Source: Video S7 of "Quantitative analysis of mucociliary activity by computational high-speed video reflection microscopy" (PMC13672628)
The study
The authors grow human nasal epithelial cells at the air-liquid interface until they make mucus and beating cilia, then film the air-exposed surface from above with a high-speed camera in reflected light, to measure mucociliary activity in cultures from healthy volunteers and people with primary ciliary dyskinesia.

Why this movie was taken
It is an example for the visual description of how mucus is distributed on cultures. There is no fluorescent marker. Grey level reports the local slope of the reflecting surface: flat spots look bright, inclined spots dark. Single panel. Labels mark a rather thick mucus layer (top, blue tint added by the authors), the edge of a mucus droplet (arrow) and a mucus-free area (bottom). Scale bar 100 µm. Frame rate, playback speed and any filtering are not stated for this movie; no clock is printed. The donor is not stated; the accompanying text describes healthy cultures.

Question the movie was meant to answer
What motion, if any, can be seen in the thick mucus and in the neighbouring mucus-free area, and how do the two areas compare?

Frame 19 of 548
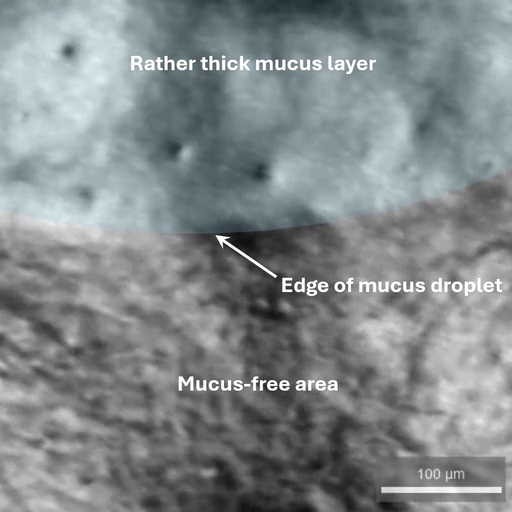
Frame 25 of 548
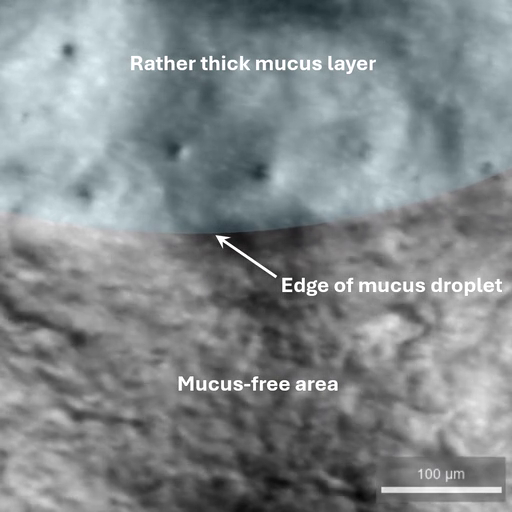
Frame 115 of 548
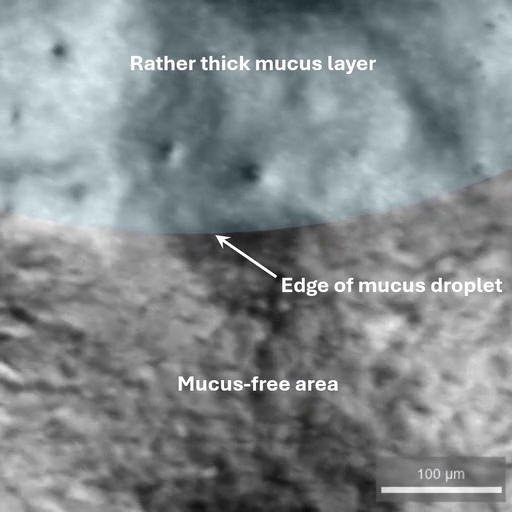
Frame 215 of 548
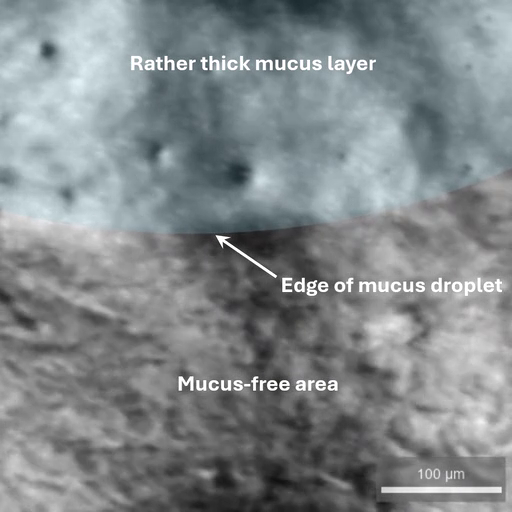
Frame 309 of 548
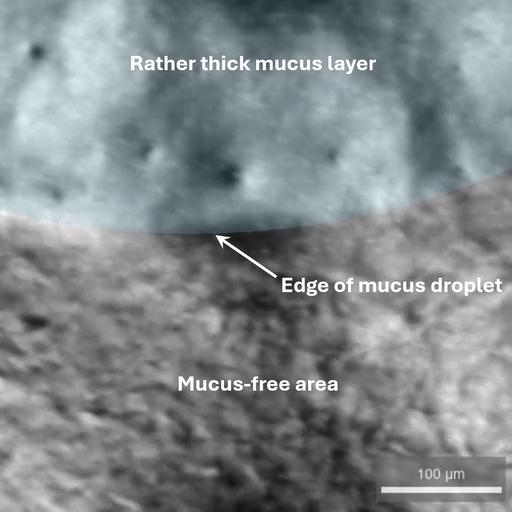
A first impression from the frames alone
One small site in the film seems to keep its rhythm in phase for about 22 cycles. Seen: the sheets happen to sample about every 47 frames at 16, 63, 110, 157, 203, 250, 297, 344, 391, 437, 484 and 531. A compact dark slope appears at nearly the same site in most of these, with a bright oval beside it in 16, 157, 203, 250 and 391. It is generally weaker in sheets between them, such as 125, 235 and 281. Mucus slopes also look alike in pairs 47 frames apart (188/235, 172/219, 203/250). Inference: two cycles of about 23.4 frames fit each gap, so a cell cluster may keep a very steady beat, which is unusual given the patchy film. The match is by eye and sparse, and an external vibration could also be that regular.

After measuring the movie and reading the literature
Two cilia patches keep nearly perfect time
In one movie of cultured human nose cells, the liquid surface over a patch of beating cilia rippled for about 22 beats with less than a tenth of a beat of drift at its steadiest spot; 1 of the other 27 steady patches was as good, most nearby surface was not, and why is untested.

Limits first. No culture with arrested cilia is available, so that control could not be run, and the site was chosen because it looked regular. The compact dark spot the reader followed is not itself a good clock: it lies on a phase boundary and flickers partly at double rate.

The rhythm around it is nonetheless real. Every frame was measured. A few pixels away the surface brightness repeats every 23.54 frames; 22 successive minima are 22-25 frames apart, and phase strays at most 0.06-0.1 cycle over about 22 cycles. The spectral line is as narrow as the recording allows. None of 4,000 random series with the film's own average spectrum comes near. The steady region spans about 70 by 40 µm, and most of it is locked to the site with a fixed spread of phases.

Is it unusual? That depends on the threshold. Phase within half a cycle is common: 33% of film blocks, against 8% of mucus blocks and under 2% of surrogates. Phase within a tenth of a cycle is rare: 19 of 7,424 film blocks, all in 2 of 28 steady patches, this one and a larger one far from the droplet edge. Strong signals look steadier, and weak ones fail the strict test even when perfectly periodic, as injected signals showed; yet only 2 of 1,963 blocks of similar strength match the site. So the site is among the steadiest places in this film, partly because it is well seen.

Vibration or lamp flicker would impose one tempo. Instead 22 of 28 patches differ from this site's period by more than 2%, the second strict patch by about 14%, and coherence with the site is nearly at its bias level by 30-50 µm.

In three other independent recordings, matched at 17.5 cycles, loosely steady blocks make up 39%, 16% and 22%, against 41% here. Strictly steady blocks are 0.2%, none and 0.02%, against 0.6% here. Visibility differs between movies, so no biological difference is claimed.

A local group of ciliated cells beating at one frequency is the best explanation. Cilia and cell borders are not resolved, so cell number and mechanism are untested. The paper already maps patchy beat frequency and describes wavelets that fade; its algorithms do not measure how long a site keeps phase, and its figures were unavailable. Zebrafish nose cilia are already known to form stable local frequency patches. What remains new is the drift figure and its rarity in one film: a new case of a known kind.

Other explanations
1. Stage vibration or lamp flicker (about 2%): predicts one line field-wide. Only 6 of 28 steady film patches are within 2% of the site's period, and the equally steady second patch has period 26.96. Beyond 80 µm 0.6% of blocks exceed coherence 0.9, without a single common phase. For it: a few distant patches do share about 23.5 frames, which is also the mode of the film's spectrum.
2. Chance match of sampled frames (<1%): rejected by all-frame measurement and 4,000 surrogates.
3. Encoding or frame-thinning artefact (about 1%): step pattern has periods of 2-4 frames and cannot give different tempos side by side.
4. High optical contrast merely reveals steadiness that all cilia share (about 35% as the reason this site stands out; compatible with the main explanation): supported by r -0.38 and by the injection test, which shows weak signals look unsteady; opposed by 2 of 1,963 amplitude-matched blocks.
5. Droplet edge stabilises the beat (about 3%): the other strict patch is far from the edge, and S1 has a similar share of steady blocks at the loose threshold.

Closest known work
Nearest: PMC9940908 (opened, passages). Zebrafish nose cilia form local frequency patches, the frequency map is stable over 10 min, and synchrony is local rather than global. Same kind of behaviour. Left as new: a cycle-by-cycle phase-drift figure for one patch in a human nasal culture, read from the liquid surface, and counts of how many blocks and patches reach it.
PMC13672628 (source, opened, passages): same preparation and movie; patchy frequency maps; no phase-persistence measurement found.
PMC10394421 (opened, passages): frequency maps of airway cultures; no phase persistence in the passages read.
PMC7616081 (opened, passages): Chlamydomonas interbeat intervals are noisy with long memory; single algal cells.
PMC8827335 (opened, passages): same group's reflection method on animal tracheas; area-averaged frequency.

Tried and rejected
Two claims in my first draft were withdrawn. (a) "Neighbouring patches did the same": at the strict level only 1 of the other 27 did. (b) "Ninefold variation between recordings" (4-37%): that comparison used different numbers of cycles; matched at 17.5 cycles the loose measure varies about 2.6-fold (16-41%), and S1's surrogate level is itself 13%. Amplitude and visibility differences between movies are uncorrected, so no biological difference is claimed.
A first phase script returned no output and was rerun. Global mean brightness peaks near 22.8 frames, not 23.54. The scale-box region is translucent and not a clean static control. The band-pass filter hides fast phase jumps; surrogates used the same filter.

